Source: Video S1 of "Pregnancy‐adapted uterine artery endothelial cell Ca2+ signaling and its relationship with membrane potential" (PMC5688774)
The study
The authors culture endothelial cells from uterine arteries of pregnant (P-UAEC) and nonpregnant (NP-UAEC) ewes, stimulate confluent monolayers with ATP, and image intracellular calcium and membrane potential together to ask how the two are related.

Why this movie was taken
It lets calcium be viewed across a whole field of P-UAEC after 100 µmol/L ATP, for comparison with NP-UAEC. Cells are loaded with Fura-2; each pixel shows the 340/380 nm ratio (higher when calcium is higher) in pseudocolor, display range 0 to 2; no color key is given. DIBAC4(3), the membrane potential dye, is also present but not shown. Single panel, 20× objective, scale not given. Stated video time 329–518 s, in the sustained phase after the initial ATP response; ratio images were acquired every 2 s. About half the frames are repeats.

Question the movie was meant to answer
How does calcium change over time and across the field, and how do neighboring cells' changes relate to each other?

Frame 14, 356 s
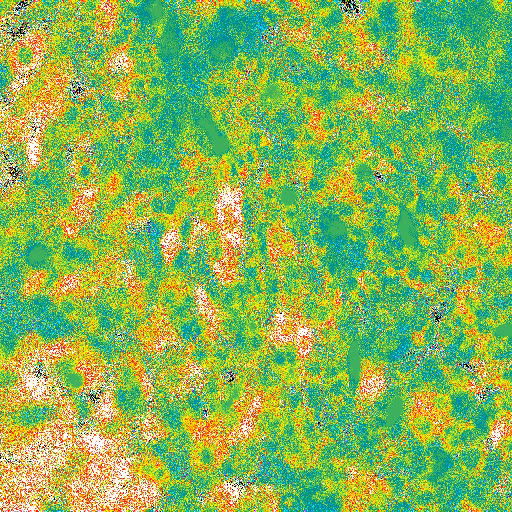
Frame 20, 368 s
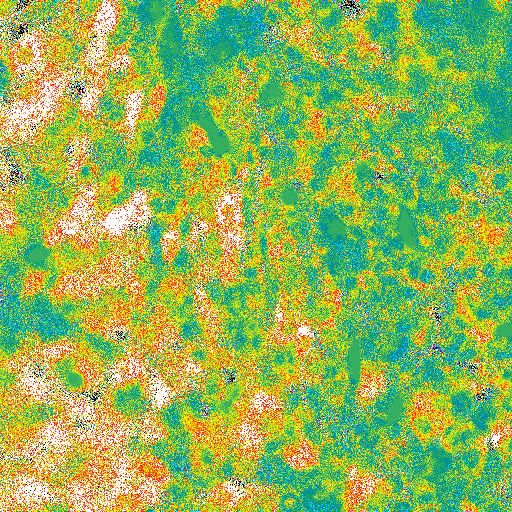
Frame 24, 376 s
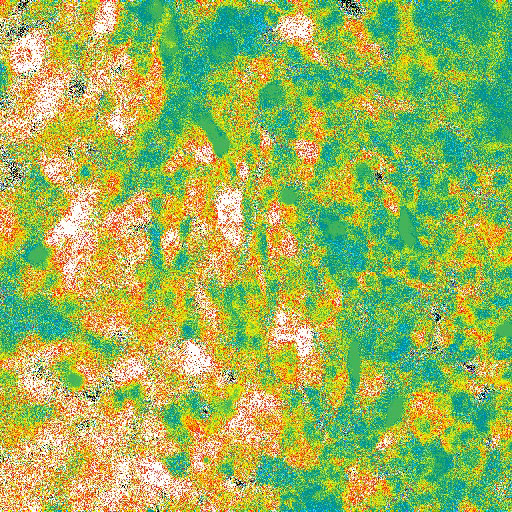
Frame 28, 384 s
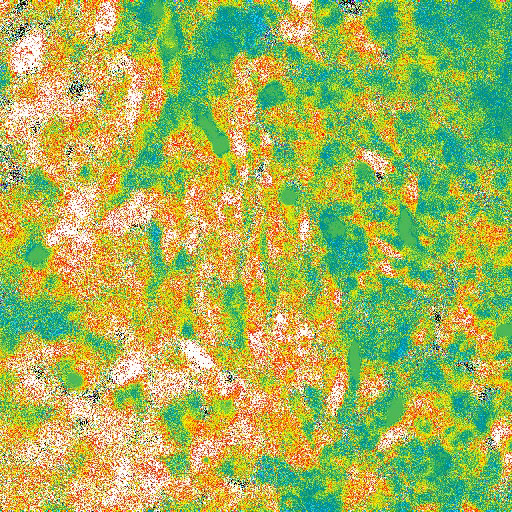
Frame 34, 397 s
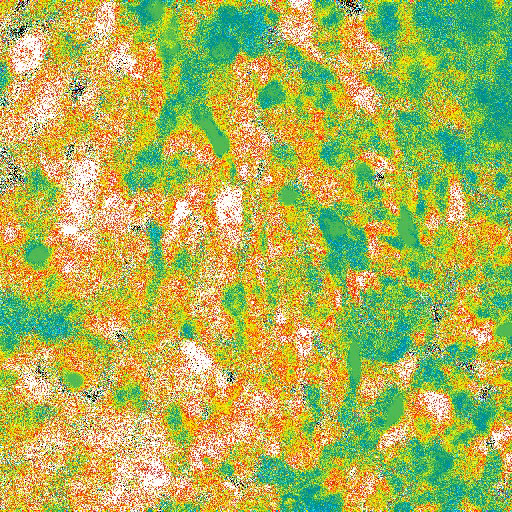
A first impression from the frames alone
Recruitment may be a travelling pulse with a trailing edge, not only a left-to-right switch-on. Seen: the sheet is quietest near 343 s. The lower left then ignites, most of the left half is up by 368-376 s, the middle by about 382 s and the far right by about 434 s. Recovery also looks ordered. Parts of the left and left-centre are falling back from about 438-454 s, while right-centre and far-right cells are still raised at 463-473 s and fade later. The lower-left corner is an exception and stays partly high. Inference: a moving band about a minute long with a recovering tail would suggest an excitable or relay-like process, such as ATP-induced ATP release, slow IP3 spread, or store depletion and refilling. Late ATP arrival alone should leave cells on, unless they desensitise on the same clock. Electrical spread through gap junctions is known to be far too fast to set a one-minute front by itself. An instrument-related swell also contributes.

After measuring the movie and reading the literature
Calcium wave also recovers in travelling order
In one field of artery-lining cells from pregnant sheep, one calcium wave crossed from lower left to upper right in about a minute, and the cells also recovered in roughly that order, with a recovery lag of about half to two-thirds of the switch-on lag.

Cause first: this movie cannot test it. There is no blocker, no raw channel and no second pregnant-cell burst. What follows concerns one burst in one field.

The authors already describe this burst as a wave that starts in the southwest and moves northeast, and Figure 5 shows it. The first reader asked whether it also switches off in order. The paper does not measure that in its text or in any of its seven figures.

It does. Switch-on moves from 352 s at the left edge to 415 s at the right; half-recovery moves from 443 to 476 s. Of 58 measurable right-third tiles, 54 recovered later than the typical left-third tile, and 7 of 8 horizontal bands show the same direction. The exception is a middle band with no such order. Position explains only about a quarter of the variation in recovery between small tiles. In the nonpregnant movie 19 of 41 right tiles were later, which is chance, although one strip analysis there gave a barely significant slope the other way.

Could cells that switch on late simply share one decay? Simulating that, with each tile's own noise, gives a recovery slope of 8-12 s per field; the movie gives 35 s. The gap remains without correction and after subtracting the smooth patches. Tiles that never reach the saturating colours still recover in order (n=83, p 0.0002).

Part of the decline is shared, however. After 445 s left and right fall almost in parallel, and their difference reverses only weakly. Identical local clocks would put far-right recovery at 489 s, later than the observed 476 s. Later areas therefore seem to stay up for less time: 55 of 58 right tiles are shorter than the left median. This shortening is less secure, at 41 of 54 after patch subtraction and p 0.08 in unsaturated tiles. Nearly the whole field is raised at 420-445 s, so this is a broad pulse and not a narrow band.

Whole-field jumps of instrument-like character fall within the recovery. The smooth patches swell too, but their right-side members rise first, so they do not carry the wave. Late ATP arrival is unlikely after active mixing five minutes earlier.

A slow relay at about 6 um/s, on an assumed pixel size, fits best, but a phase gradient among oscillating cells would look the same. Known endothelial calcium pulses with recovery are faster and shorter, and wing-disc waves slower. The gain over the source paper is a measured, ordered recovery: modest, and unrepeated.

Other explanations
(1) Staggered switch-on, simultaneous shut-off (about 7%). For: left and right fall in parallel after about 445 s; whole-field steps at 459-477 s. Against: observed off slopes 31-49 s lie outside the common-clock simulations of 7-21 s in all three corrections.
(2) Phase gradient among cells that oscillate without relay (about 18%). For: looks identical in a single burst. Against: smooth two-dimensional onset map, no NE ordering in NP. Not excluded.
(3) Uneven ATP arrival (about 3%). For: would be directional. Against: ATP mixed at once by pipette, movie starts 329 s later, nearly all cells already responded.
(4) Lamp or instrument swell as sole cause (about 1%). Smooth patches swell in both movies, but right-side patches rise earlier (385 s, n=23) than left-side ones (428 s, n=7), opposite to the cells. Instrument effects do add whole-field steps. The patches are not shown to be cell-free.
(5) Colour saturation. It does not make the recovery order. For shortening it matters less than the choice of correction: unsaturated tiles give -35 s per field (n=83, p 0.0002) after jitter correction, but only -18 s (n=75, p 0.08) after patch subtraction.

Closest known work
Nearest, opened: PMC5688774 (source). Same event, direction and P/NP contrast stated; left as new are only the measured order of recovery and pulse width.
PMC3531288 (opened, passages): HUVEC chains, calcium pulses about 17 um/s, 10-15 s wide, with a refractory stage, gap-junction diffusion in the model. Same kind of pulse; mechanically evoked, in chains, faster and shorter.
PMC4980486 (opened, passages): fly wing disc waves needing IP3 receptor and gap junctions, 0.4 um/s, about 6 min per cell, recurrent; slower, other tissue.
Not opened (search openings only): PMC6312409 periodic cochlear waves; PMC2928752 astrocyte model; PMC10952239 endothelial waves after PAR2 activation.
Yi 2010 and 2011 are known only through the source paper.

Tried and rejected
Half-fall without correction as sole evidence (whole-field steps lie inside the recovery). Double-logistic fits per strip: unstable offsets, including the far-right P strip (437 s uncorrected, opposite to the trend) and a scattered patch-subtracted set; counted as uninformative, not as support. Smooth green objects as cell-free background (not demonstrable; used as one of three corrections). Uneven ATP delivery. A fixed-width, one-minute band. Saturation as cause of the recovery order. Lower left as a failed recovery.

